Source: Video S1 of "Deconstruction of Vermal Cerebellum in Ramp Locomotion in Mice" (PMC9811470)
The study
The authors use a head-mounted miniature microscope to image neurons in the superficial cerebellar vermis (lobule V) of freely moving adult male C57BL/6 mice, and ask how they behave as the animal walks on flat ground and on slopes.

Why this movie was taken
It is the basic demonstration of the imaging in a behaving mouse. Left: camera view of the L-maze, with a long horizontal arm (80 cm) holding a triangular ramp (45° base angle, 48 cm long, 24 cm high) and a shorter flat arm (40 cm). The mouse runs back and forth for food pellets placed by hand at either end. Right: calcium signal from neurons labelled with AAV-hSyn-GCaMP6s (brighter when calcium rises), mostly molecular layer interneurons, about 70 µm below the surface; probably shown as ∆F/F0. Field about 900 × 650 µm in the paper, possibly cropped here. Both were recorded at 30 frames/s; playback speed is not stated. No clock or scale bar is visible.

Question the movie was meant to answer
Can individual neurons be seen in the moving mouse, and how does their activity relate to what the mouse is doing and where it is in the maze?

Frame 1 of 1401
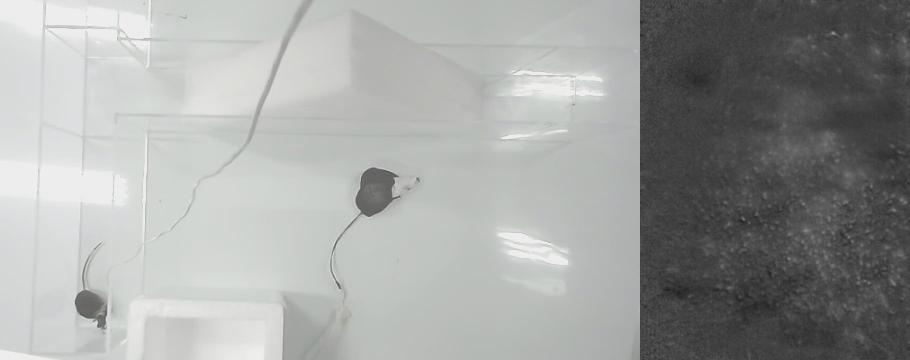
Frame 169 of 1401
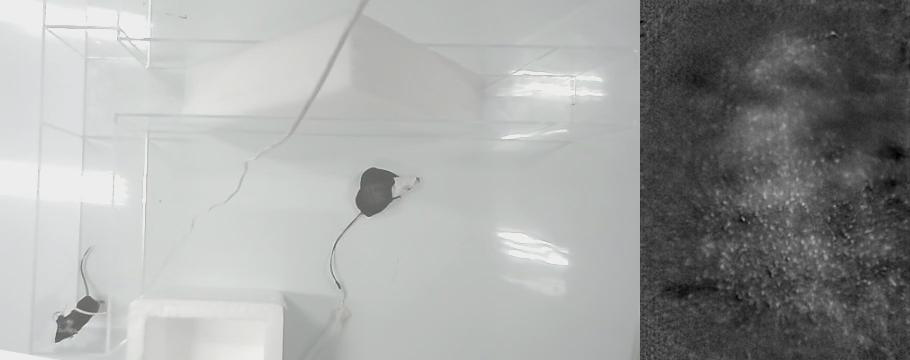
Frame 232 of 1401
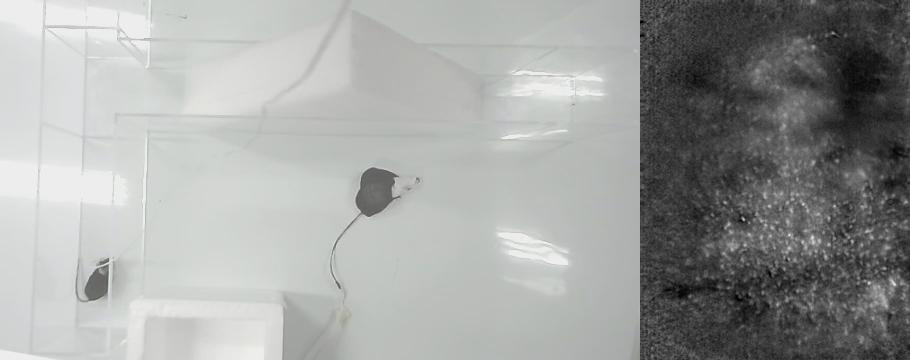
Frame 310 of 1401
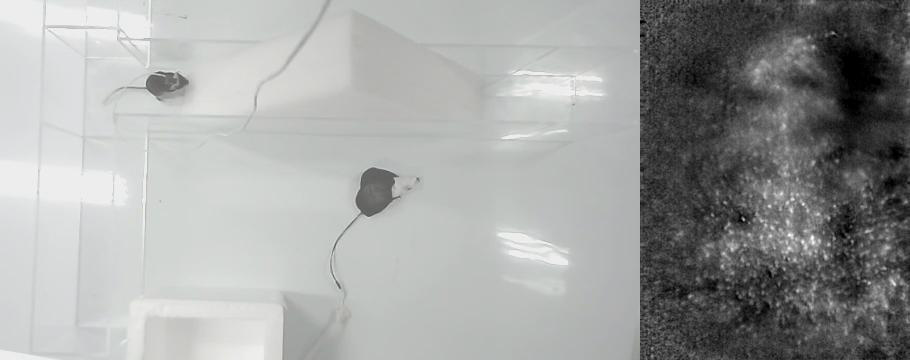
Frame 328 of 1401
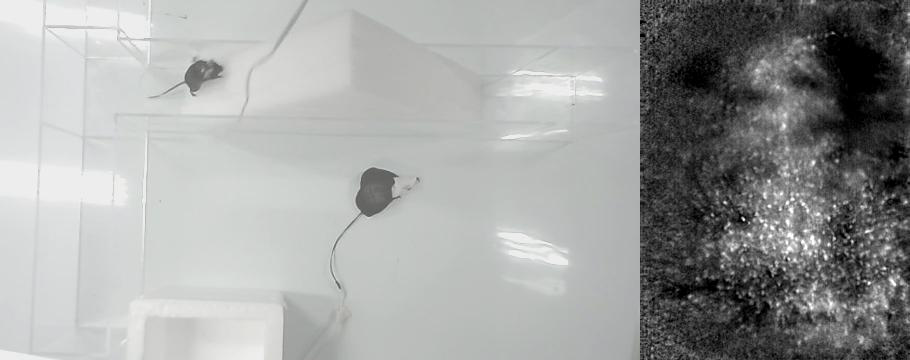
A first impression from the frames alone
The field alternates between two recurring spatial configurations, and one switch occurs during a crouch without a step. Frames: in configuration A (40-200, 715-1081, 1119) a compact dark spot sits at the field margin, a row of evenly spaced cells is often visible, and the patch beside the central cluster is weak. In configuration B (1, 382-640, 1129-1342) that patch is prominent, the dark spot is weak or replaced by paired edges, and the extreme edge often brightens. A changes to B at both crests. B changes to A in crouches, between frames 1 and 40 and between 680 and 715. The patterns stay recognisable across large changes in overall brightness, so a common gain cannot explain them. Frames 232-328 look intermediate, so this is not a strict latch. Inference: the hidden variable could be head pitch (nose-down in descent and feeding, raised in climbing or pellet handling), encoded by vestibular, neck or limb input or producing a focal tilt. It could also be task phase, with B running from the crest until food is taken. Reward-expectation signals are established in cerebellar granule cells, so the second idea is possible. The notes describe the crest switches but do not link them to those in the crouches.

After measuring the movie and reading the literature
Cerebellar activity pattern shifts as mouse crests ramp
In one mouse, both times it topped the ramp, the brightest activity in this patch of cerebellum shifted from the centre and upper arc towards the right and lower right, as the authors already illustrate; of two claimed reversals while the mouse crouched, one is partial and the other is absent.

What could not be tested comes first: there are no head-movement data, no calcium-insensitive reference and no other movie with behaviour, and this file holds one mouse crossing two crests. The cause of any switch therefore remains untested.

The first reader saw two patterns alternating across the movie, changing one way at the crests and back during crouches. The crest half holds, 2 of 2. The right-hand patch and lower right brighten while the upper arc dims. The two change maps, from opposite running directions, correlate at 0.86, and 0.85 without clipped pixels. Of 422 bright spots with local background removed, 367 change in the same direction on both laps. Control times reach 0.55 and 0.45 at most, against 0.83 between crests. Fits for image shift, warp and graded blur recover changes I imposed (0.57-0.97) but explain at most 1% of the crest maps in that rerun, 2% with all terms. A 0.3-pixel shift amid real noise is recovered poorly (0.13), so very small displacement or a change of depth is not excluded. Speed does not track the pattern while travelling (-0.05, -0.03), although the mouse slows at both crests.

The crouch half is 1 of 2, partial. Near frame 25 the spots move against the crest change (-0.61, -0.48), and only 1 and 2 of 46 control times do so as strongly; in raw values the second match weakens to -0.37, with 12 of 46 as strong. Near 690 there is no reversal (+0.22, +0.32); the change resembles recruitment at climb onset. Movement measured in the camera view rises around both events. Frame 640, labelled B, is anticorrelated with 6 of 10 other B frames. The movie does not establish two shared states.

The best reading is the hand-over from uphill to downhill interneurons. The source paper shows it: Figure 3A carries arrows at the centre and lower right, and Figures 3-5 and S4-S6 plot the cell classes. One measurement sits awkwardly: more spots rise than fall on descent (224 against 33), whereas the paper finds more uphill cells.

The downhill pattern also outlasts the slope, but walking direction, head angle, task phase and slow indicator decay are not separated, and Figure 3B already contains a cell with similar persistence. I rate the finding as ordinary and largely in the source paper, with the crouch link unproven.

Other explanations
1. Head pitch as driver of the crest switch (about 30%; compatible with the best explanation; not tested). For: the visible side of the head and scope changes over the crest, and the nose moves near frame 25. Against: the pattern persists on the flat after descent.

2. Task phase from crest to food (about 10%; not tested). For: on the same left flat the projection is -620/-742 outbound and +347/+169 on return. Against: right-crouch decay from about 500 is gradual with no sharp step. Pellet contact is not visible, and walking direction and indicator decay confound.

3. Focal change or brain displacement (about 15% at crests, 35% for part of the crouch changes). For: tile shifts up to about 1.2 px near 690, with tile correlations only 0.33-0.72 and so unreliable. Against at crests: controlled fits above, with the stated limits.

4. Display gain (under 5% at crests). Gain explains 0% of the crest maps but 29% of the 690 change.

5. Speed (under 10%). Correlation with image-plane speed while travelling is -0.05/-0.03. Against me: speed does fall at both crests (3.26 to 2.30 and 3.38 to 2.81 px/frame), and camera perspective was not corrected. The paper's speed-matched trials still contain uphill and downhill cells.

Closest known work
PMC9811470 (source; passages, figures opened) is nearest: the same crest hand-over. Left over: the spatial change repeating over 2 crests, and one partial crouch reversal.
PMC3411825 (opened, passages): lobule IV/V interneurons and granule cells rise with locomotion; no slope.
PMC6989121 (opened, passages): freely moving imaging of lobule V Purkinje dendrites with an accelerometer; no slope.
PMC5489315 (search abstract only): Purkinje cells in rat caudal vermis mix head rotation and gravity signals; makes head pitch plausible only.
PMC12889654 (search abstract only): granule cells with sustained reward anticipation; makes task phase plausible only.

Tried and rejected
- One shared two-state switch: B frames disagree with each other and only one axis looks bimodal.
- My earlier view that the event near 25 is no more distinctive than other moments: too strong. With local background removed, only 1 and 2 of 46 controls match it.
- Shift, affine, blur: controls passed, crests not explained.
- Whole-field registration at 600-680 failed because template correlation fell to about zero; not used.
- Motionless crouch: near 25 the motion measure goes from about 1.5 to 2-2.7; near 690 from about 2 to 3-4. Cable and lighting changes may contribute.
- Largest-object tracking follows the experimenter's hand at about 625-676 and from about 1357; excluded.
- Duplicate frames: none.

